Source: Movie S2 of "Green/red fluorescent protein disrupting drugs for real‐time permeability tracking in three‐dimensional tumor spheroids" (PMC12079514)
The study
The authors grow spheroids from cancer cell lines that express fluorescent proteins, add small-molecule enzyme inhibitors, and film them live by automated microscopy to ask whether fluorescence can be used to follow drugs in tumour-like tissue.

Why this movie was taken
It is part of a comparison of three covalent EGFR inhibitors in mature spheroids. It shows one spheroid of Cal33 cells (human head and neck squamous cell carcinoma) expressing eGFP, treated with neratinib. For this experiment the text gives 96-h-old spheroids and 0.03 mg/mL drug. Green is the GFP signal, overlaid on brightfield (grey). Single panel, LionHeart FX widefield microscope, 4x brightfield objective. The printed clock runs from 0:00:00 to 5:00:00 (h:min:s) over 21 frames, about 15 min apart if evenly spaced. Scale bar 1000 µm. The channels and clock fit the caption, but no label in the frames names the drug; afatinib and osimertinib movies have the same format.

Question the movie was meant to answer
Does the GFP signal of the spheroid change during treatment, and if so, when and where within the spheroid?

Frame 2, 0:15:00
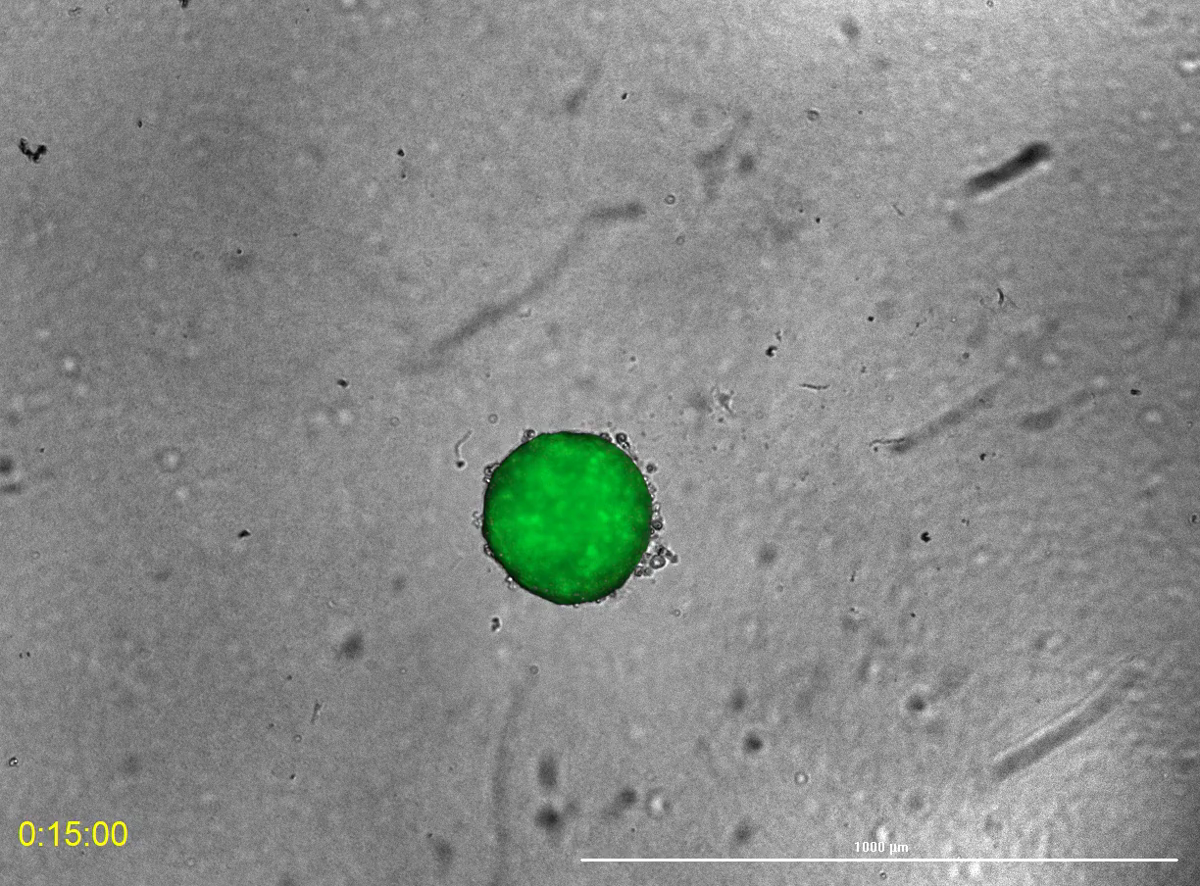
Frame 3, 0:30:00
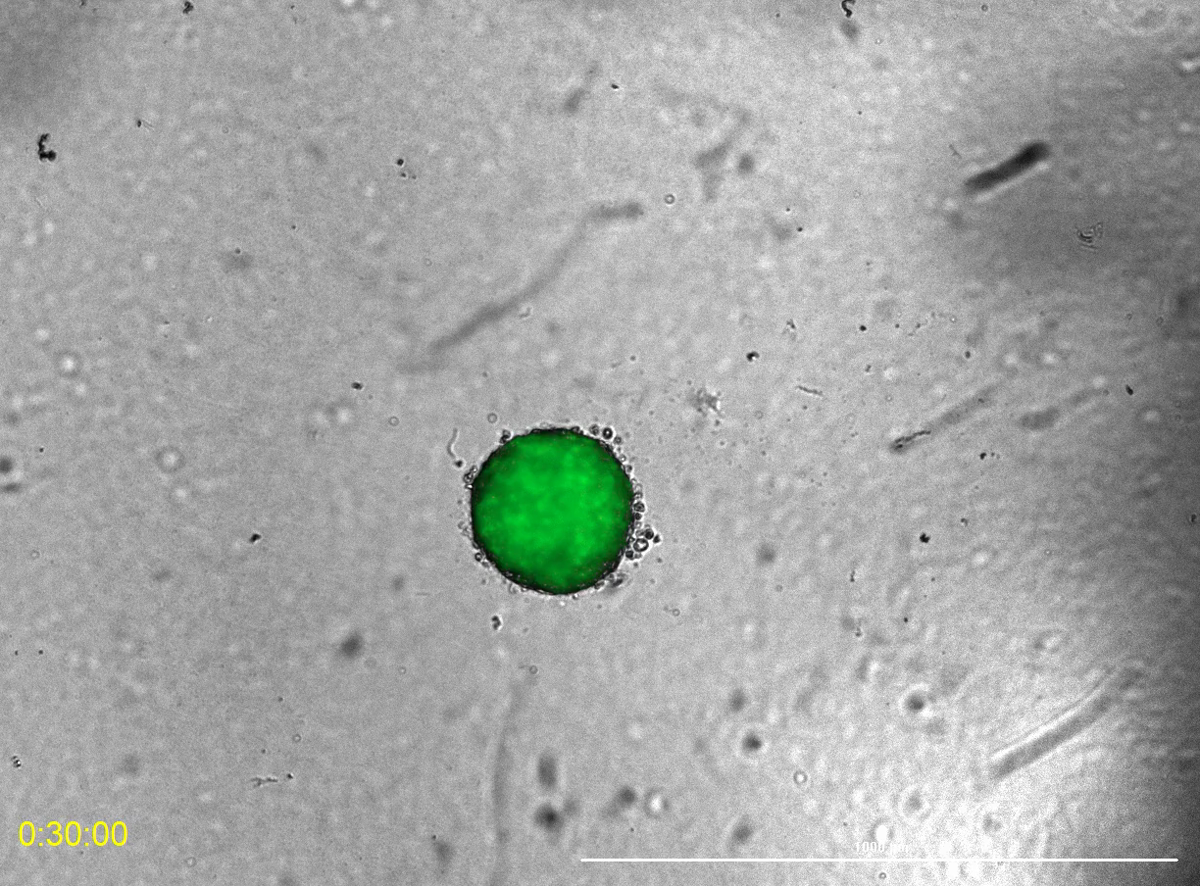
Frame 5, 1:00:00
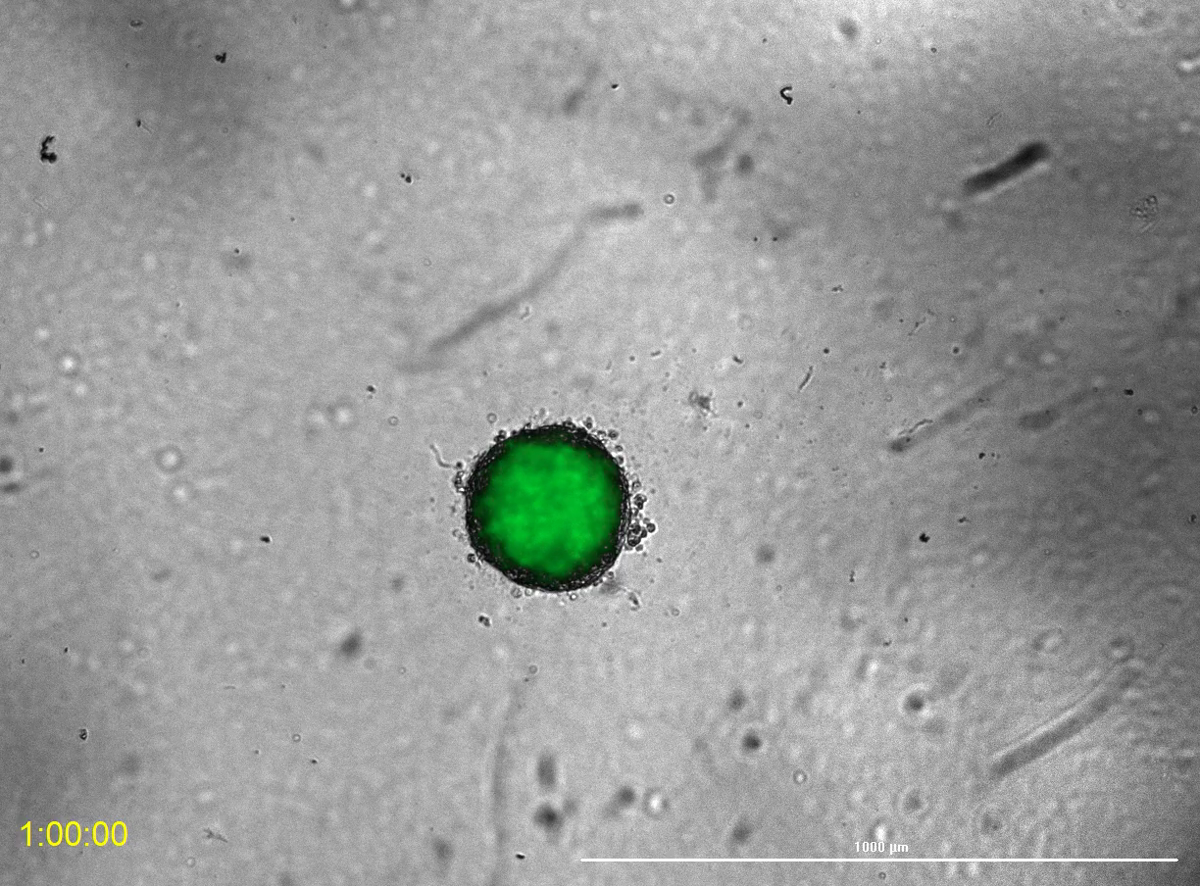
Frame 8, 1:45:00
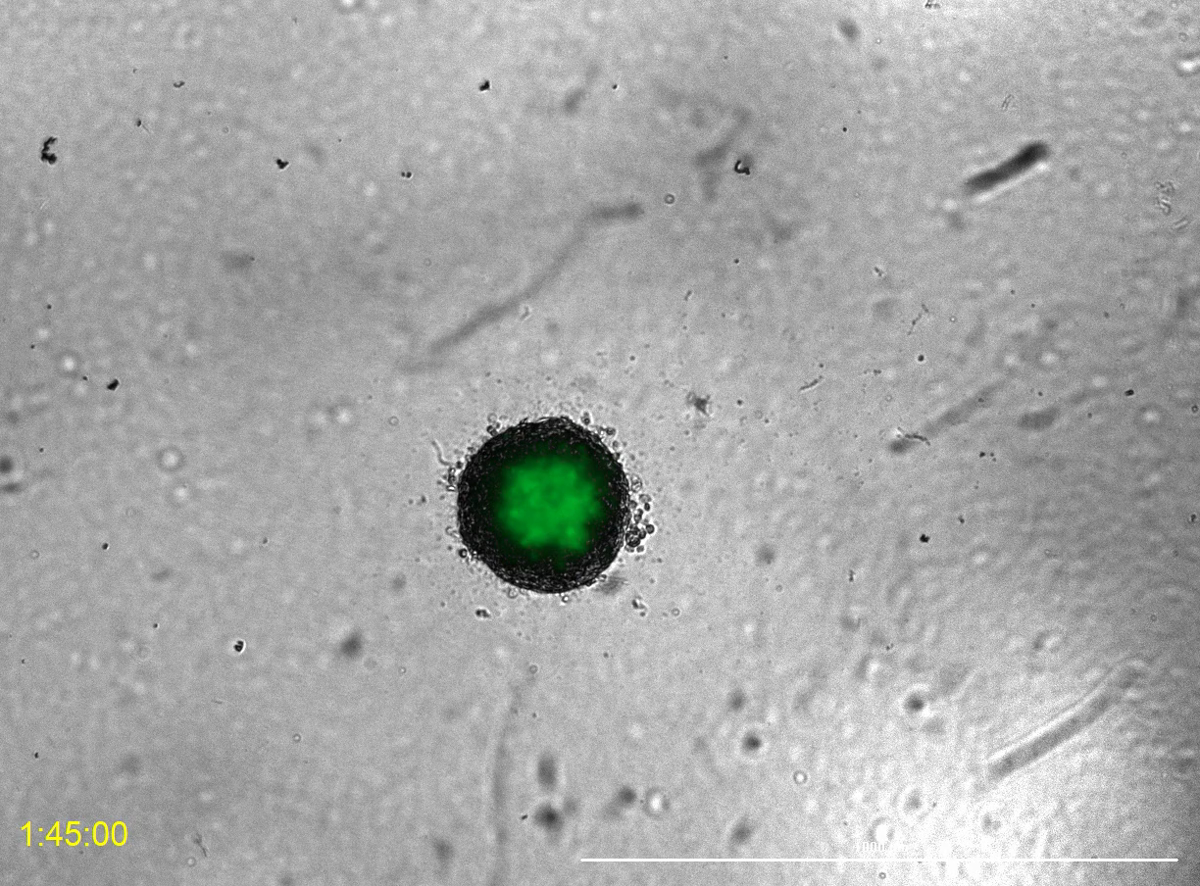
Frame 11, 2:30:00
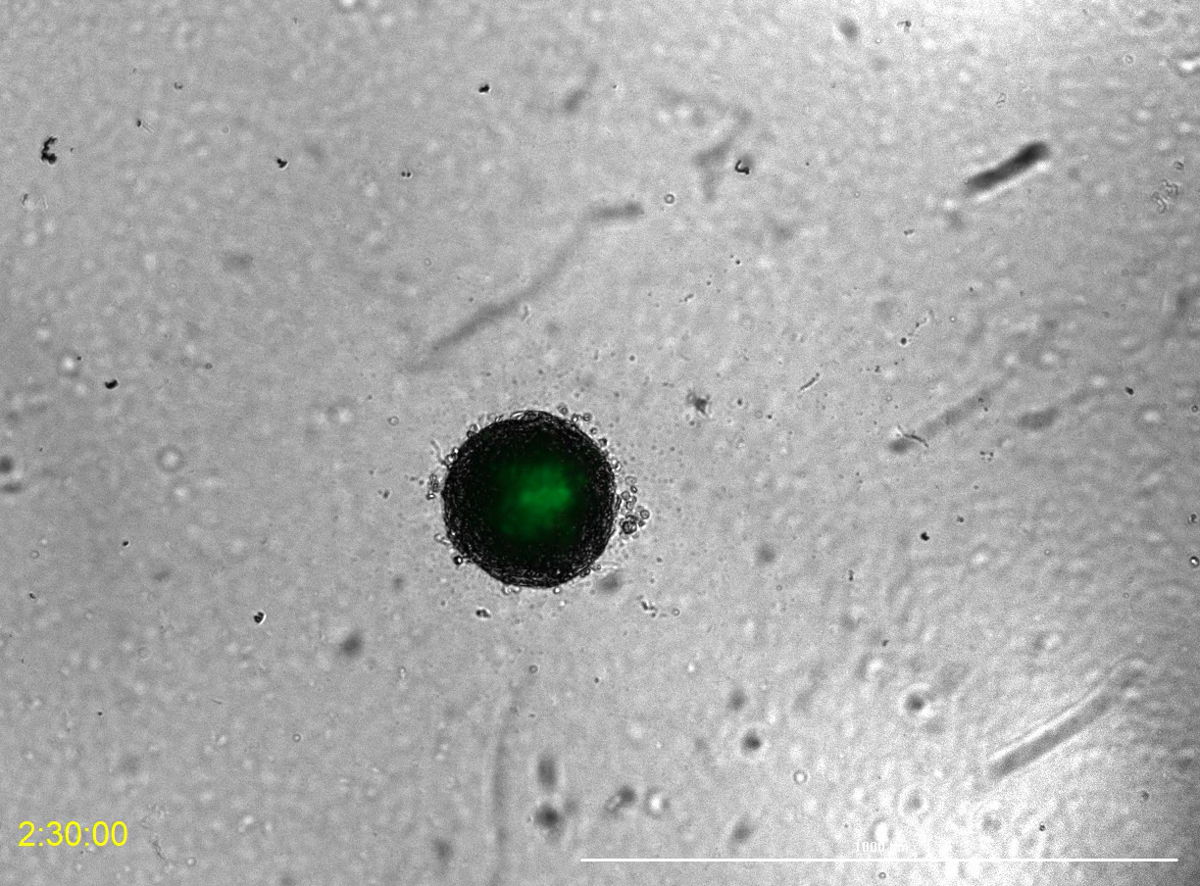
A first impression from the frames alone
The middle stays too bright for a symmetric shell of loss, so the remnant may be cells near the plate rather than the true centre. Frames: at 1:45 the bright core spans only about 155 of 290 µm, yet the middle has dimmed by only about a fifth; at 2:30 the core is about 95 µm and the middle keeps about a third. My calculation: if widefield summed all depths equally and loss were spherically symmetric, the middle should keep about 53% at 1:45 and 33% at 2:30. The later value fits, the earlier one does not. Inference: cells on the underside may be shielded from drug by the plate, or scattering may make the microscope see mostly the near side. A one-view projection cannot tell the deepest cells from cells at the bottom pole, so the order of loss in depth is less certain than the order across radius.

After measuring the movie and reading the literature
Bright middle: real, but its cause is unresolved
In one tumour ball losing its green glow from the rim inwards under neratinib, the middle stays brighter than simple equal-sided loss predicts, but part of the excess comes from how the core was measured and from an uneven, drifting early signal also seen with other drugs, so this one-view movie cannot show whether the last glowing cells sit at the centre or on the underside.

Whether the last glowing cells lie at the centre or on the underside cannot be decided: there is one neratinib Cal33 spheroid, one view, no depth stack and no untreated movie.

What is seen is firm for this spheroid. Neratinib removes GFP from the rim inward. At 1:45 the core is 154 µm wide at half maximum and the centre keeps 0.82 of its 15-min value. Equal-sided loss fitted from 15 min predicts a dimmer middle at 1:15, 1:45 and 2:15, in four of four sectors and all seven display gammas. Inverting single frames, apparent core density rises from 0.40 to 0.72 between 15 min and 2:15, impossible for pure loss in a linear projection. Fig 4b plots the same retained middle, n = 2.

Part of the puzzle is arithmetic. A ball's projection falls to half at 87% of its radius, so the expected centre at 1:45 is 61%, not 53%. Part is the baseline. All three Cal33 spheroids (neratinib, afatinib, osimertinib) begin flatter than a ball, neratinib most. With afatinib the centre also rises 5-9% early without such a front, but osimertinib's does not. The paper's Fig 6 shows treated co-culture cores brightening above 100% before loss. From 45 min on, a concentric model fits frame 8 (136 observed, 134 predicted) and frame 11 (75, 72), less well frame 10 (106, 100). That start was chosen after the fact, omits 22% of the signal already lost, and still leaves 5-8 points of excess in the ratios. A 9% gain correction does not rescue the 15-min baseline. So the baseline reduces the anomaly; it does not abolish it.

The first reader's two causes do not work singly. Underside sparing alone leaves the central chord unchanged. Near-side viewing alone makes the middle dim sooner. Together they fit modestly better, and central texture persists at full amplitude while the disc shrinks. But a transparent ball focused at mid-height nearly does the same, simulated contrast is too high, and correlation is lower than pole sparing predicts. A deep co-culture core remains visible.

I give about 50% to roughly concentric loss with an early changing, non-ball signal, and 30% to underside sparing with attenuation. Both mechanisms are inferred. That spheroid imaging degrades beyond about 100 µm, and that undersides may lack medium contact, is already recognised in light-sheet work; only this quantitative mismatch is added. A z-resolved stack, or a spheroid suspended in gel, would decide.

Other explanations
1. Underside (near-objective) cells spared AND light attenuated with depth. FOR: from frame 2, fit improves from RMSE 10.0 (concentric) or 9.2 (attenuated concentric) to 7.5; central cell-scale texture persists f4 to f8 (r 0.79; four null values <=0.27) and f10 (0.68), amplitude 5.3, 5.6, 6.0. Attenuated concentric simulations give amplitude ratios 0.18-0.78, attenuated pole-sparing 0.89-0.98, observed 1.04 and 1.16. AGAINST: gain is small from frame 4 (8.1 to 6.5, partial shift 0.32); a transparent ball focused at mid-height also nearly keeps texture (0.92, 0.82); simulated contrast 0.08-0.20 against 0.03 observed, so simulation is qualitative; observed r is below the pole-sparing r of 0.96-1.00; afatinib and osimertinib texture also persists. Focus height unknown. Likelihood 0.3.
2. Shielding alone: a displaced ball keeps the same central chord; fit returns zero shift. Rejected as sole cause.
3. Near-side viewing alone: makes concentric loss dim the middle sooner (simulated centre at f8 0.59 transparent, 0.53 and 0.44 attenuated). Rejected as sole cause. The first reader offered 2 and 3 as alternatives; only both together work.
4. Display gamma alone: 0.25-1.3 never removes the sign. 0.05.
5. Tall or columnar remnant, or dead shell becoming clearer: not excluded. Co-culture summed core signal did not rise as the shell faded, and brightfield stays dark. 0.15.

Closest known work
Nearest: PMC5122899 (opened, passages): light-sheet imaging of spheroids in 96-well plates; resolution degrades beyond about 100 µm depth from scattering, and for spreading spheroids the bottom is assumed not in contact with medium. Same underside and depth issues; differs in a glucose sensor and true 3D. PMC4909318 (opened, passages): attenuation prevents complete confocal images of spheroids over 100 µm. Same optical limit; no drug front. PMC12079514 (source, opened): same curves, no depth test. PMC5605697 and PMC9119453 (abstracts only): tomography of opaque spheroids; widefield projections. Left as new: only the quantitative symmetry mismatch in this one drug front.

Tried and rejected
Clipping (frame 1 only), gamma, centre misplacement, sector asymmetry, blur 0-25 µm, shielding alone, attenuation alone. Texture persistence is only suggestive. The co-culture green core stays visible inside a roughly 370 µm spheroid, against a view limited to the surface, though its height is not measured. The remnant is off-centre in plane by about 10 µm at f8-10 and 23-28 µm at f11-12, so perfect concentricity fails late. My earlier claim that most of the mismatch is a baseline problem was narrowed after a check.

